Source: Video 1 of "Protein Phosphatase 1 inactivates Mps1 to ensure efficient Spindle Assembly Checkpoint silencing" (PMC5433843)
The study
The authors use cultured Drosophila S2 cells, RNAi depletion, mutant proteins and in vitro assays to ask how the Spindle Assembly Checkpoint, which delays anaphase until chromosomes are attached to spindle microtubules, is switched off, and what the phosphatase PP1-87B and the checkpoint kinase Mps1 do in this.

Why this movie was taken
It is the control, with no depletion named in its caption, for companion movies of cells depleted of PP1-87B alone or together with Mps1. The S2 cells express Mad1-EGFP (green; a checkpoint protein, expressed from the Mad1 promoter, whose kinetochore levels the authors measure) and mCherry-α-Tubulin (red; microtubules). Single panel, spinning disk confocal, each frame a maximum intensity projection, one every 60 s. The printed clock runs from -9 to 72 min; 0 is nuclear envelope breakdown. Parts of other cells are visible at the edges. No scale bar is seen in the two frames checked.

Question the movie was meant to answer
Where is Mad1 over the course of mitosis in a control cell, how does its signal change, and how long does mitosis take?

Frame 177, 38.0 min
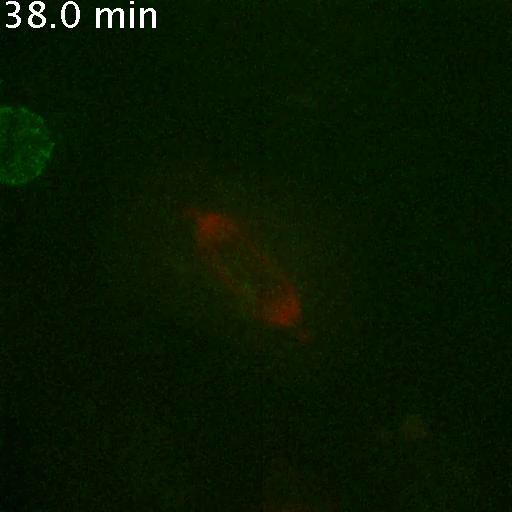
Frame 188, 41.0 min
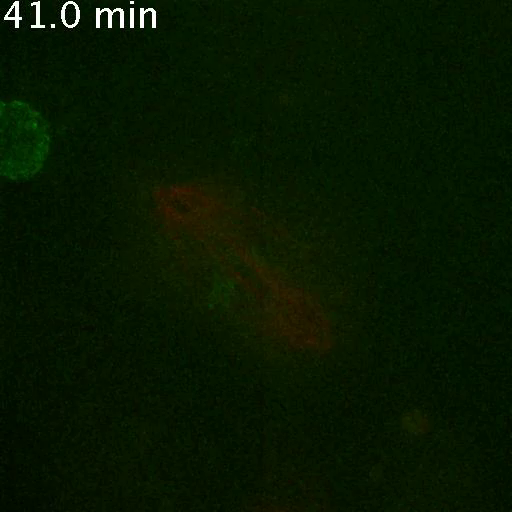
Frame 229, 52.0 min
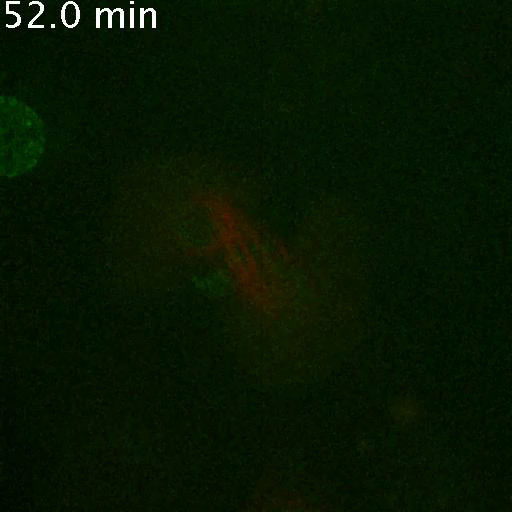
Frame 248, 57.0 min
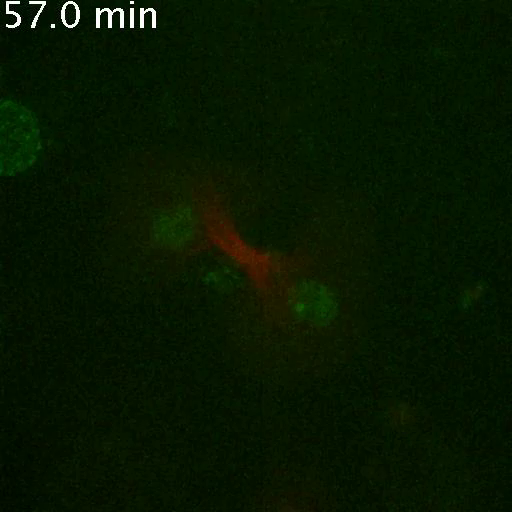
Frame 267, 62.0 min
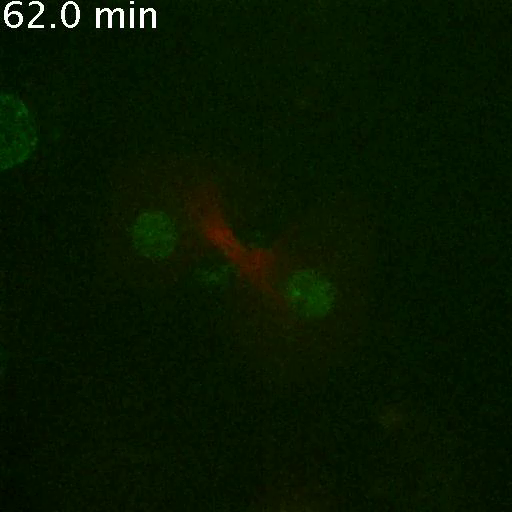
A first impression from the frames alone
A broad Mad1 body stays at the division plane and never rejoins either nucleus. Seen: a weak, irregular Mad1-EGFP patch, wider than a kinetochore focus, lies near the spindle middle from about 30-32 min. By 41 min it is beside the bundles. It stays there to 72 min while both nuclei refill, and it neither splits, follows a pole, nor fills like the nuclei. Known: Mad1 is expected at kinetochores or pores, and mammalian Mad1 has also been reported at Golgi. Inference: it could be a Mad1 aggregate, membrane or annulate-lamella-like material with pore proteins, a Golgi or vesicle cluster delivered to the furrow, or a chromatin fragment that fails to import. The background mentions no such pool.

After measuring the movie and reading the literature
Mad1 patch beside the furrow in one cell
In the one control fly cell filmed through division, a patch of the checkpoint protein Mad1 follows a path from the middle of the spindle to the cleavage furrow and stays there, outside both new nuclei, for about 30 minutes.

The cause of this patch could not be tested: there is no DNA, Megator, membrane or Golgi marker, no cell without Mad1-EGFP, and no second control cell. What follows is one cell.

Mad1 normally sits at the nuclear envelope in interphase, loads on unattached kinetochores and returns to the nuclei after division. In this control S2 cell a small part does something else. As kinetochore signal fades (about 18-30 min), diffuse green remains mid-spindle. It lies to one side of the plate, and as chromosomes part at 37-40 min an irregular patch, 30-40 px long, separates. A kymograph across the spindle shows a continuous path to the side of the cell. From about 49 min the patch is at the furrow tip, where tubulin is near background, partly at or beyond the cell edge. It is still there at 72 min. A fainter mesh lies on the other flank.

It is not noise: in 11 of 11 single time points tested it beats any other blob in the cell. After 49 min it is not tubulin bleed-through. Between 55 and 70 min its total is steady or slowly falling while both nuclei roughly double, so it neither fills like a nucleus nor visibly empties into one. Lack of exchange is inference.

One measurement cuts against simple carry-over: the total rises from about 3.3k at 37 min to 9.4k at 43 min. Material may be added at the furrow, or the threshold may undercount over the spindle. Before about 28 min the peak finder is unreliable.

The best-supported reading remains leftover spindle or nuclear material, Mad1 with Megator and Mad2 or an aggregate (about 42%). Fly Mad1 binds both and can form bodies away from pores; spindle-matrix proteins are reported to regulate Mad2 and Mps1. A membrane pool is the main rival: S2 cells have ER beside the anaphase mid-spindle, and equatorial bulges and bridge protrusions in telophase. Trapped chromatin and edge debris are not closed.

Repetition: none of the two other Mad1 movies shows it, but one never leaves metaphase and the other is dim and ends in anaphase. Three movies of other proteins lack it.

The paper does not discuss it. Its Figure 1A control kymograph shows a green midline through telophase, closely resembling one rebuilt from this movie. The still series stops at anaphase onset. Two likely relevant papers could not be opened, so absence from print is weakly tested. A real but modest lead of unknown frequency.

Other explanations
1. Membrane-bound pool (ER, spindle-envelope or annulate-lamella-like) gathered at the furrow: about 27%. For: irregular shape, low tubulin, mesh on the other flank, signal rising at anaphase; S2 ultrastructure shows ER alongside the anaphase mid-spindle, equatorial bulges and bridge protrusions in telophase. Against: track begins inside the spindle region; most anaphase ER is polar.
2. Lagging or trapped chromatin or kinetochores: about 13%. For: starts at the plate, stays at the equator. Against: no kinetochore-like foci and no rounded, filling micronucleus in 30 min. No DNA marker.
3. Golgi or vesicle cluster: about 6%. For: signal rises at the furrow. Against: the track runs outward from the spindle.
4. Extracellular or autofluorescent debris: about 10%. For: ends at or beyond the cell edge; faint green debris occurs around cells in Video 2. Against: continuous motion from the spindle; absent from the site earlier.
5. Noise, bleed-through or duplicated frames: about 2%.

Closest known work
Nearest opened: PMC6223205 (passages): fly Mad1 binds Megator and Mad2 and forms intranuclear territories. Same proteins; interphase or spermatocyte nuclei, no furrow body in the passages read. PMC6261614 (passages): membrane-less spindle matrix in embryos; Chromator mirrors microtubules in anaphase and telophase, then returns to chromosomes. Not Mad1, no left-behind body in the passages read. PMC6003134 (passages): S2 ultrastructure with mid-spindle ER, equatorial bulges and bridge protrusions; no Mad1 imaging. What is left as new: an extranuclear Mad1 patch beside the furrow, in one cell. PMC2686406 (Lince-Faria 2009) and PMC2526703 (MBoC 2008), likely the most relevant, could not be opened. Searches for Mad1 at midzone, midbody or furrow gave no match.

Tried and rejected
Tubulin bleed-through, for the period after 49 min; noise; duplicated frames (unique frames used); debris fixed in place from the start; a cluster arriving from outside (track runs outward). Revised: the patch is not simply inside the cell beside the midzone; it ends at the furrow tip. Bleaching could not be corrected: the only reference nucleus (28 to about 20) drifts out of frame.

